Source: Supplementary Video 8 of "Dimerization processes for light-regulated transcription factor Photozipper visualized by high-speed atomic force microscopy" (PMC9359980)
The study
The authors use HS-AFM to image single molecules of Photozipper (PZ), a blue-light-responsive transcription factor made by truncating and modifying AUREO1 from the alga Vaucheria frigida. PZ has a light-sensing LOV domain joined by a linker to a DNA-binding bZIP domain. They compare its structure and behaviour in the dark and in blue light.

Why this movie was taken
To follow individual molecules at high magnification. Purified recombinant wild-type PZ (38 nM for the matching figure) lies on mica in buffer, under continuous blue light (450 nm). There are no cells and no fluorescent label: colour shows height, brighter being taller (full scale about 3.5 nm in the matching figure). Open and filled arrowheads each mark one PZ molecule. Single panel, 0.5 s per image, played at real speed; each image is repeated over many file frames. The legend gives 60×60 nm at 80×80 pixels, but this file is 70×70 pixels, so the exact field size is unsure (0.75 nm per pixel would give about 52 nm).

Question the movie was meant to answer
How do the two marked molecules move under blue light, and does their relation to each other change over time?

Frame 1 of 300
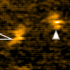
Two Photozipper molecules lie separately on mica under blue light, each free to move and, in principle, to find a partner. Each chain carries a compact LOV domain, which holds a flavin (FMN), joined by a linker to a basic-leucine-zipper domain that is thought to be largely flexible until it pairs. From other work, Photozipper is mainly monomeric in the dark, where a helix beside LOV (A'α) covers a hydrophobic patch on its β-sheet. Blue light bonds the flavin to a conserved cysteine, the helix comes away, and the bared LOV surface lets two molecules pair, so their bZIPs bind DNA more tightly (PMC8184817). In a diatom relative, light also releases LOV from the bZIP it restrains in the dark (PMC4721966). The movie asks whether two lit molecules approach, and whether any contact lasts.

At this moment the marked molecules are roughly 30 nm apart, centre to centre, with no continuous bridge of protein between them; the gap is hardly taller than the background. Each has a tall point, higher in the molecule marked by the filled arrowhead, and a lower, irregular spread. The tall part is probably folded LOV and the lower part linker and bZIP, but height alone cannot assign domains, and movement during line-by-line scanning could give the ragged outlines. Illumination makes the lit state likely, but one image cannot show it, nor prove that each particle is a monomer.

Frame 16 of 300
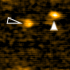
The two lit Photozipper molecules have come closer but have not joined: their tall points, earlier about 30 nm apart, are now about 20 nm apart. The closing is by the molecule at the open arrowhead, which moved roughly 13 nm, mostly toward its neighbour, while the other shifted about 6 nm, mainly sideways. Drift of the whole field could add to both shifts, but not to the change in separation. This took a single 0.5 s image, far slower than a free protein diffuses, so mica likely holds each molecule weakly while it wanders. One approach cannot show attraction.

Both molecules are also more compact, having lost most of their low, irregular spread: each now covers roughly half the area it did. The bZIP and linker may have drawn in against LOV, or they may be moving too fast to trace; steadier molecules during the scan would also look rounder. Faint low streaks reach into the gap but do not bridge it, so pairing is not shown.

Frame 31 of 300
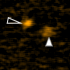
The two lit Photozipper molecules move closer again, still without joining, and this time the molecule at the filled arrowhead makes the move. It shifts about 13 nm while its neighbour stays within about 1 nm of its earlier position, so field drift cannot explain the step. Their centres are now about 16 nm apart, with only background height between them. Each molecule has now made a large step while the other moved less, which fits independent hopping between weak contacts with mica. Directed attraction is not shown.

The molecule that moved has also lost its tall point and become a low patch about 8 nm across, broken along the scan lines. It has not spread: it covers less area than before and its apparent volume is less than half. It is therefore probably still shifting or turning as the tip crosses it, so that much of it is missed. A molecule settled flat, with linker and bZIP spread out, should look wider, though protein too mobile to trace and unfolding cannot be excluded. Its neighbour loses much less height, so the overall darker background does not account for this loss.

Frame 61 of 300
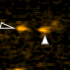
The two Photozipper molecules stop closing and instead keep about 16 nm between their tall points as the pair swings by roughly 20°. They first shift together by about 2 nm, which field drift could explain. The open-arrowhead molecule then moves about 5 nm while its neighbour moves only about 1 nm, so that step is its own. A steady spacing could mean a loose link through linker and bZIP chains too thin or mobile to trace. Two independent wanderers could also do this over so few images, and low tails that face each other still leave a gap of background height, so a dimer is not shown.

The filled-arrowhead molecule regains a tall, compact point, which makes lasting unfolding unlikely and favours motion or turning during the earlier scan. Its neighbour dips in height and recovers too. A faint low patch about 10 nm beyond the filled-arrowhead molecule may be extended linker and bZIP, or separate material. A third, unmarked tall particle also appears at the field's edge.

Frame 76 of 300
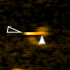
The two lit Photozipper molecules now meet: a continuous ridge of protein height joins them for the first time, and their tall points are only about 10 nm apart, down from 16 nm. The open-arrowhead molecule does most of the closing, moving 6 to 7 nm toward its neighbour, which shifts about 2 nm. The unmarked particle at the field's edge does not follow it, so this is not drift.

Contact between LOV domains or through the bZIP zippers is possible, but the ridge does not identify the interface. It spans only about three scan lines, perhaps 20 ms of recording, and is cut off sharply on both sides. The open-arrowhead molecule may therefore have been caught mid-movement, or the tip may have blurred two close neighbours together. Its point is the tallest this molecule has shown, probably because LOV tipped upright or protein overlapped. Low patches on both sides of the ridge may be linker and bZIP, or traces of the molecules before and after a jump. A stable dimer needs the contact to persist.

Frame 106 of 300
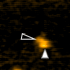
The two lit Photozipper molecules now form one body, so a dimer, or at least a lasting complex, becomes more likely, although the step in between is unclear. In the image 0.5 s after first contact only a thin ridge about 12 nm long appears, with one tall point and an area of about 35 nm², no more than one molecule covered from 0.5 to 2 s (about 25 to 55 nm²). Both may be stacked or moving too fast to trace fully, or one may have been missed. In the next image the body has moved about 7 nm and turned by roughly 45°, and it covers about 70 nm², as expected if it now holds both. Size is only supporting evidence, since each molecule looked at least as large in the ragged first image. The unmarked particle at the field's edge hardly moves, so drift does not explain the shift.

In the lit state the exposed LOV surfaces could pair and the bZIPs zip together, but the merged body hides the interface. Its tallest point lies at the filled arrowhead, with a lower shoulder toward the open one and no separate second peak, perhaps because the partner's LOV has turned or is partly overlapped. Two neighbours crowded together on mica without specific binding remain possible.

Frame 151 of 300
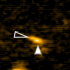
The two lit Photozipper molecules stay joined and rearrange as one body, which strengthens the case for a dimer: about 2.5 s have passed since first contact, and through several changes of shape the last four images all show a body about twice as large as one molecule typically was before contact. Over 1.5 s the shoulder and main peak first merge into a compact mass with one central peak, which grows bulkier in the next image. The complex then opens into a slim ridge about 11 nm long and 4 nm wide, with a main peak and a weaker one 3 to 4 nm apart. The LOV domains probably packed side by side or partly overlapped, then lay down in line, though a turn of the whole dimer would look similar.

The peak moves about 4 nm in the first step while the unmarked particle barely moves, so that step belongs to the complex; the later shifts of 1 to 2 nm could be drift. No separate bZIP can be traced: a faint patch about 9 nm away resembles the background. The binding interface remains unseen.

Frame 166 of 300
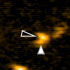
The two lit Photozipper molecules stay joined, about 3 s after first contact, and their complex folds from a slim ridge into a bent body roughly 10 to 12 nm across. The tallest point now has a lower lobe about 4 nm away and a shorter arm beside the open arrowhead, with a notch between them. The partners may have hinged about their contact, as flexible linkers would allow, with LOV and bZIP parts spread differently on mica. A small jump during the scan could also offset the two halves, so the notch need not be a real gap between domains.

The peak moves nearly 5 nm in this single 0.5 s step, while the unmarked particle shifts only 1 to 2 nm, so most of the move belongs to the complex. A low, streaky patch appears about 13 nm away, centre to centre, with its near edge only about 4 to 5 nm from the complex. The height between them falls low but not quite to background, which two neighbouring edges blurred by the tip would also give. It is probably another loosely held molecule, though extended bZIP reaching through a barely traceable linker is possible.

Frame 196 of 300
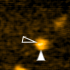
The two lit Photozipper molecules stay joined, now about 4 s after first contact, and their complex flattens and then gathers again. Within 0.5 s the bent body becomes a low, slim ridge about 11 nm long. In the next image it is a compact mass about 9 to 10 nm across, with a tall bar at its centre and no notch. This return to an earlier form fits a dimer whose domains keep repacking on flexible linkers, though tipping of the whole complex would look alike. The brief dip in height may be partly instrumental, since the unmarked particle looks lower too.

While the complex lies flat, a faint low trail runs from its end to the patch about 12 nm away. The patch may touch it there, or blurred edges and a mid-scan movement may draw the trail. Any link is brief: in the next image the two are about 21 nm apart with bare background between them. The complex moves about 3 nm in each step, in different directions, as expected for wandering on mica, while the patch goes the opposite way. A separate, loosely held molecule that may have brushed the pair is therefore likelier than extended bZIP. The binding interface is still hidden.

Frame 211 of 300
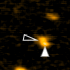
The two lit Photozipper molecules stay joined, now about 4.5 s after first contact, as their complex opens from a compact mass into a short two-lobed body. Two tall points about 2 to 3 nm apart are just resolved, with continuous protein height between them. The point at the filled arrowhead is taller. This resembles the earlier slim ridge, so the pair probably alternates between packed and opened arrangements without separating. The lobes may well be the two LOV domains: in the study's close-up movie of a lit dimer, the points marked as LOV lie about 2 to 2.5 nm apart. One bZIP could still contribute here. The slimmer outline is partly due to a lower background in this image, but the split peak is not explained by that.

The body's centre shifts only 2 to 3 nm, so most of the change is internal rearrangement or turning. The faint patch meanwhile moves about 7 nm and gathers a clearer peak, while the unmarked particle moves about 1 nm. That independent step further favours a separate, loosely held molecule.

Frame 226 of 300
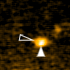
The two lit Photozipper molecules stay joined, now about 5 s after first contact, and their complex closes again from a two-lobed body into one compact mass within a single 0.5 s step. The two tall points merge into one higher peak, with a lower shoulder toward the open arrowhead; the whole is about 10 by 7 nm. This fits the alternation between opened and packed arrangements, probably LOV domains stacking or partly overlapping, though tipping of the whole dimer would look alike. A raised background in these scan lines adds some of the height and breadth, but would not by itself merge the peaks.

The body's centre shifts only about 2 nm, which drift could explain, since the unmarked particle has dropped out of view. The faint patch moves about 9 nm, narrowing its distance from the complex from about 21 to 16 nm. Its large, separate step still suits a loosely held molecule, and no contact with the pair is visible.

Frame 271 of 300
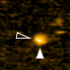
The two lit Photozipper molecules stay joined, now about 6.5 s after first contact, and their complex loosens and repacks again. It first shows a tall main lobe with a lower bar about 4 nm away, then regathers into a round mass, and now spreads to about 10 by 9 nm with a single sharp peak and sloping flanks. The bar lies along the scan lines, so a small mid-scan jump could have offset it; either way, the partners do not separate. The body shifts only 1 to 2 nm per image, which drift could explain.

While the mass was round, a low tail joined to it reached about 9 nm out and faded into a faint arc, then was lost. It may have been linker and bZIP briefly extended. However, the loosely held neighbour was missing from its usual place in that image, so it may instead have brushed against the pair in passing. The neighbour had just appeared taller and split. It is now two faint pieces, a thin streak about 16 nm from the complex and a patch about 19 nm away, as expected for a molecule hopping during the scan. Any touch was brief, and nothing shows that it stayed with the pair.

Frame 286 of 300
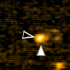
The two lit Photozipper molecules stay joined, now about 7 s after first contact, and their complex gathers from a broad mass with sloping flanks into a slightly tighter one within a single 0.5 s step. The core is now about 8 by 6 nm, and its sharp peak has become a short, oblique tall ridge. The LOV domains probably pack closely again, though a turn of the whole dimer would look alike. The body shifts only 1 to 2 nm, which drift could explain. Contact that outlasts so many repackings best fits a lasting dimer, but the binding interface remains unseen.

The loosely held neighbour comes closer, from about 16 to 12 or 13 nm, and appears as two faint patches about 6 nm apart, probably because it moved during the scan. A low shoulder of the complex faces it, perhaps linker and bZIP. Only very low material, far below the height of the complex, lies between them, and blurred edges could produce it, so contact is not established. A tall particle also appears near the field's edge. It lies about 30 nm from where the unmarked one was last seen 2.5 s earlier, so it is probably a new arrival.

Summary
Photozipper joins a flavin-bearing LOV domain to a DNA-binding bZIP. From other work, blue light bonds the flavin to a cysteine and exposes a hydrophobic LOV surface through which two molecules can pair, so that they bind DNA more tightly (PMC8184817). Here, two lit molecules wander on mica, probably hopping between weak contacts. Their tall points, probably LOV, start about 30 nm apart, close to about 20 nm by 0.5 s and 16 nm by 1 s, and are still about 16 nm apart at 2 s, after the pair has swung by about 20°. At 2.5 s a continuous ridge of protein first joins them, with their points about 10 nm apart. At 3 s the body is a thin ridge no larger than one molecule, so contact there is unclear. From 3.5 s to the last image at 9.5 s they form one body of roughly 60 to 90 nm², about twice what each covered from 0.5 to 2 s (about 25 to 55 nm²). It moves as a unit and alternates between a compact mass and opened, two-lobed shapes. This best fits a dimer whose domains repack on flexible linkers. A faint, probably separate molecule wanders nearby and may brush the pair briefly, but does not stay.

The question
The movie answers this partly. It clearly shows that the molecules move separately, approach and meet, and then lie together as one body. Frames 1 and 61 show two bodies with a gap; frame 76 shows first contact; frame 106 shows a body large enough for both; frame 166 shows it moving as a unit by more than the unmarked particle; frames 151, 211 and 286 show a persistent complex. Independent steps and the unmarked particle's small shifts rule out drift as the cause. The movie does not show that bZIP or LOV forms the interface, that light caused the joining, or how long the complex lasts, because it has no dark comparison and no separation. In a companion movie (Supplementary Movie 9) a lit pair does come apart: a body mostly 70 to 85 nm² gives two molecules mostly of about 25 to 50 nm², so contact is reversible and the size comparison is sound, though approximate. Once the molecules merge, their identities rest on the authors' arrowheads. It is one event, so it gives no rates.

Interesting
1. The complex alternates between packed and two-lobed forms (frames 151, 211, 286) without separating. Its resolved points are about 2 to 4 nm apart; the points marked as LOV in the close-up movie of a lit dimer are about 2 to 2.5 nm apart. The LOV domains may repeatedly touch and part while bZIP holds the pair, or stay paired while the whole dimer turns. Confidence is moderate for the shape change and low for the domains involved. Faster scanning, simulated AFM images of model dimers, bZIP- or LOV-deleted proteins and mutants of the LOV pairing surface would test this.

2. The molecules keep about 16 nm apart from 1 to 2 s, before visible contact, while swinging. Thin linker or bZIP chains may already tether them, but chance is as likely; confidence is low. Many encounters, compared with simulated independent wandering and with a mutant unable to form the flavin–cysteine bond, would show whether a preferred spacing exists.

3. The faint neighbour comes within about 12 to 13 nm of the pair three times (frames 166, 181 and 286). A low trail at frame 181 and a tail on the complex at frame 256 may be brief touches, yet it never stays. The dimer may have no free binding site, or the neighbour may not be active Photozipper. Confidence is low. Encounter outcomes could be counted across protein concentrations, with pure monomers and dimers.

